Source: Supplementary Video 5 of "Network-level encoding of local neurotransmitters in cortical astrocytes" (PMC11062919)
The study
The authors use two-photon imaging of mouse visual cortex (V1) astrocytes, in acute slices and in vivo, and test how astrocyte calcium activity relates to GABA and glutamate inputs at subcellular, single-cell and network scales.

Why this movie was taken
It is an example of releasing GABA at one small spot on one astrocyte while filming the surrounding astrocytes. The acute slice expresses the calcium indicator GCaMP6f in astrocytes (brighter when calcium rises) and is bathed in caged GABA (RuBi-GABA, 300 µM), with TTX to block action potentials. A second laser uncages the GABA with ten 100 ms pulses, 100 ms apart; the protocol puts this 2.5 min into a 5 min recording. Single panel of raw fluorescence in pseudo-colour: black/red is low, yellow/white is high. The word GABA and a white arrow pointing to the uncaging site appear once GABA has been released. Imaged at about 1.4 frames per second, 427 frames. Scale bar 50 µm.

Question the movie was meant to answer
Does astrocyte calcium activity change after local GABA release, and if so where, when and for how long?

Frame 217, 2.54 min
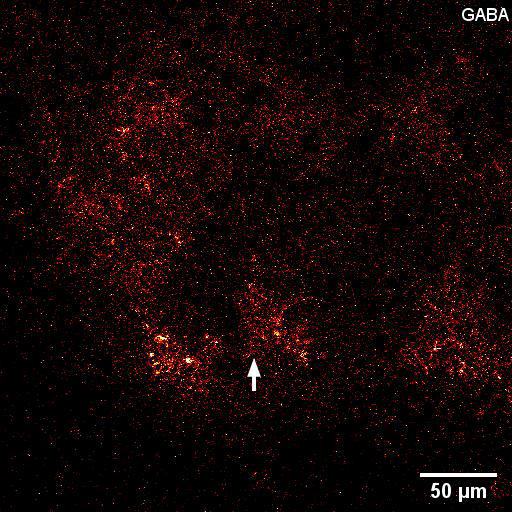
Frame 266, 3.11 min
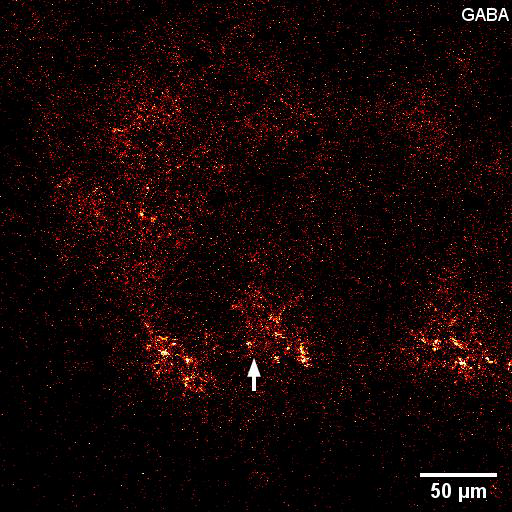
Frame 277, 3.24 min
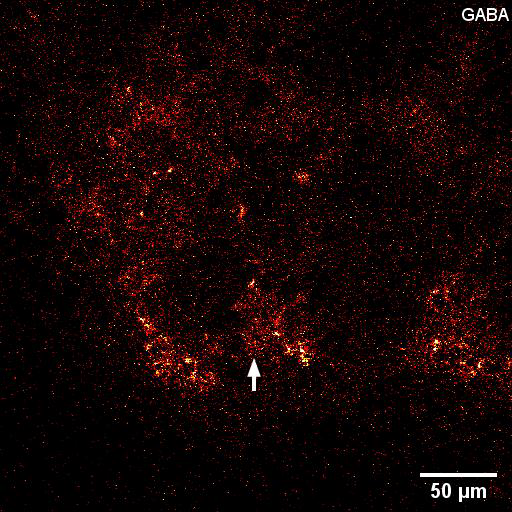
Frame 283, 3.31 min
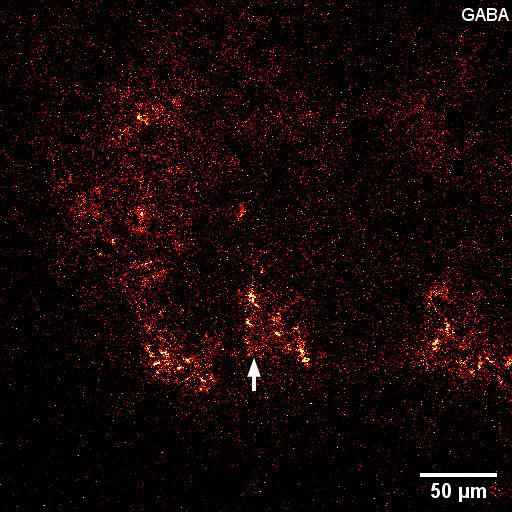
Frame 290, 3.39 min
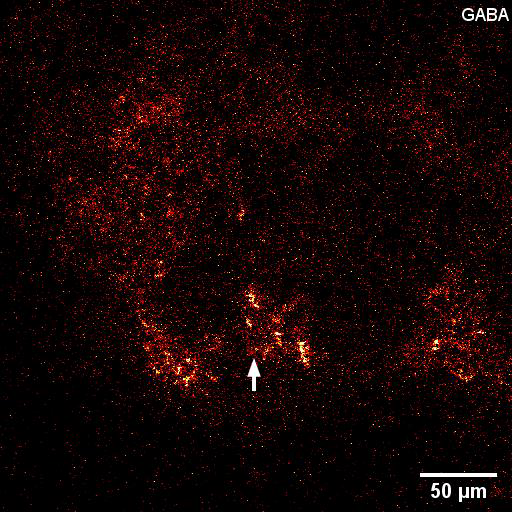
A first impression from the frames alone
The first clear response after focal GABA starts away from the release point, about 20 s late. Frames: at 2.54 to 2.71 min the arrow site does not flash. At about 2.82 to 2.85 min a star-shaped domain on the central branch flares as the brightest event in the cell so far. The lower-right edge follows by about 2.9 to 3.0, while sites beside the arrow light only from about 3.03. Direct gating at the release spot would predict the earliest calcium there. Knowledge: Gi/o and PLC/IP3 signalling with store release can add delay. Inference: GABA may raise excitability across the cell, and the most excitable store or branch point fires first, so input location and response location are uncoupled.

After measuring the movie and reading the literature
After GABA, far branch lights before release site
In one astrocyte, the first strong calcium flare after GABA release came about 18 seconds later on a branch 30 µm away while the release spot stayed quiet, but the same order is common by chance in that cell and was not seen in the one other GABA-treated cell examined.

What cannot be tested comes first: this cell has no laser-only, receptor-block, repeat or moved-spot trial, so nothing here shows that GABA caused the flare or which mechanism did.

Seen, in one cell and one release: the label appears at frame 214. The visible area within 10 µm of the arrow then stayed slightly below baseline for 26 frames. At frame 240, 18 s after release, a branching domain 30 µm away flared to 24 baseline s.d., having never exceeded 3.3. The lower-right edge followed at frame 247 and discrete near-site events from about frame 260. Drift, saturation and repeated frames do not explain it. The reader's description holds for strong events. A small event 33 µm away came at frame 221, a faint patch 9 µm away flickered at 228-234, and the lower-right edge had been active up to release.

Position carries little information. About 67% of the cell lies over 25 µm from the tip and about 5% within 10 µm. Starting the clock at arbitrary moments before release, the next event was 25 µm or more away in 73% of starts for smaller events and 61% for larger ones, and came within 26 frames in 67% and 41%. Distances were unchanged after release. That test rests on only 10 and 3 events. Activity was already climbing before release, and four sites over 100 µm away flared before the branch. What remains unusual is the size of the flare.

The other movies disagree: 0 of 3 repeat it. Video 3, the only other GABA cell opened, brightened at the spot within one averaged frame. Video 6 appears to show the same cell; glutamate within about 4 µm of the same place raised the 0-10 µm signal by 195% within 5 frames, and the branch did not rise early. The site can respond.

The paper reports near and far increases peaking after a minute or more. Fig. 2l plots almost no near change and about one extra far event in the first 30 s after GABA, with the reverse for glutamate in Fig. 2n, not corrected for area. The nearest other paper, PMC5758790, gives a GABA-B microdomain delay near 15 s, so late onset is ordinary.

I conclude that the flare is real, its link to GABA is plausible but untested, and a preferred first-firing store is not shown. New is one cell's sequence and its contrast with glutamate, which area-corrected onset distances over the authors' 24 paired cells could test.

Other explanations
1. Spontaneous event unrelated to GABA (about 23%). For: next-event latency of 26 frames or less in 41-67% of arbitrary starts; activity rising beforehand; 8 of 27 cells do not respond in the paper. Against: unusual size; the later sustained rise. Zero events of 100 px in 213 frames still allows up to about 30% in 26 frames (inference).
2. Cell-wide sensitisation, most excitable store or branch point fires first (about 10%). For: late flare on a branch. Against: that branch was not a frequent firer (maximum 3.3 s.d.), did not respond early to glutamate, and Video 3 responds at the spot at once.
3. Local refractoriness after the 209-215 event 13 µm away (about 4%). For: it ended as GABA was released. Against: the left near region had not just fired.
4. Weak uncaging, wrong plane or hidden site (about 3%). Against: at nearly the same spot glutamate raised the 0-10 µm signal 195% in 5 frames. For: GABA dose is not measured here; the lasting glow at the glutamate tip could include a laser effect.
5. Drift, saturation, splicing: excluded.

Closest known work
PMC11062919 (source, opened): same experiment; near and far increases, late peak, and Fig. 2l with far above near early after GABA. Does not describe this cell or test first-event position per area.
PMC5758790 (opened), nearest other paper: GABA-B responses of cortical astrocytes to SST interneurons, microdomain delay 14.93 ± 1.34 s, longer in proximal processes and soma. Same slow timing; release is diffuse, so no distance from the source.
PMC11649242 (opened): responses start in arbor domains and surge when over about 23% is active, needing IP3R2; sensory stimulation and ATP, not GABA.
PMC12257579 (opened passages): GABA-B store release in prefrontal astrocytes; bath agonist, cell-level regions.
PMC11089000 (abstract only): distal signals conditionally integrated at the soma.
Left as new: only one cell's sequence, with a paired glutamate trial.

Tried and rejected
Artefacts: drift, saturation, repeated frames. Pre-only baselines inflate later detections, so events were recounted with a whole-movie baseline. Branch as a habitual hot spot: not supported. Unresponsive site: not supported. Video 6 regions in a check lacked the 10 px field offset; a check repeats them shifted: branch first exceeds its baseline at frame 303, near regions at 218 and 222. Distance change after GABA: none. Brief bright outer bands in Video 4 were not interpreted.

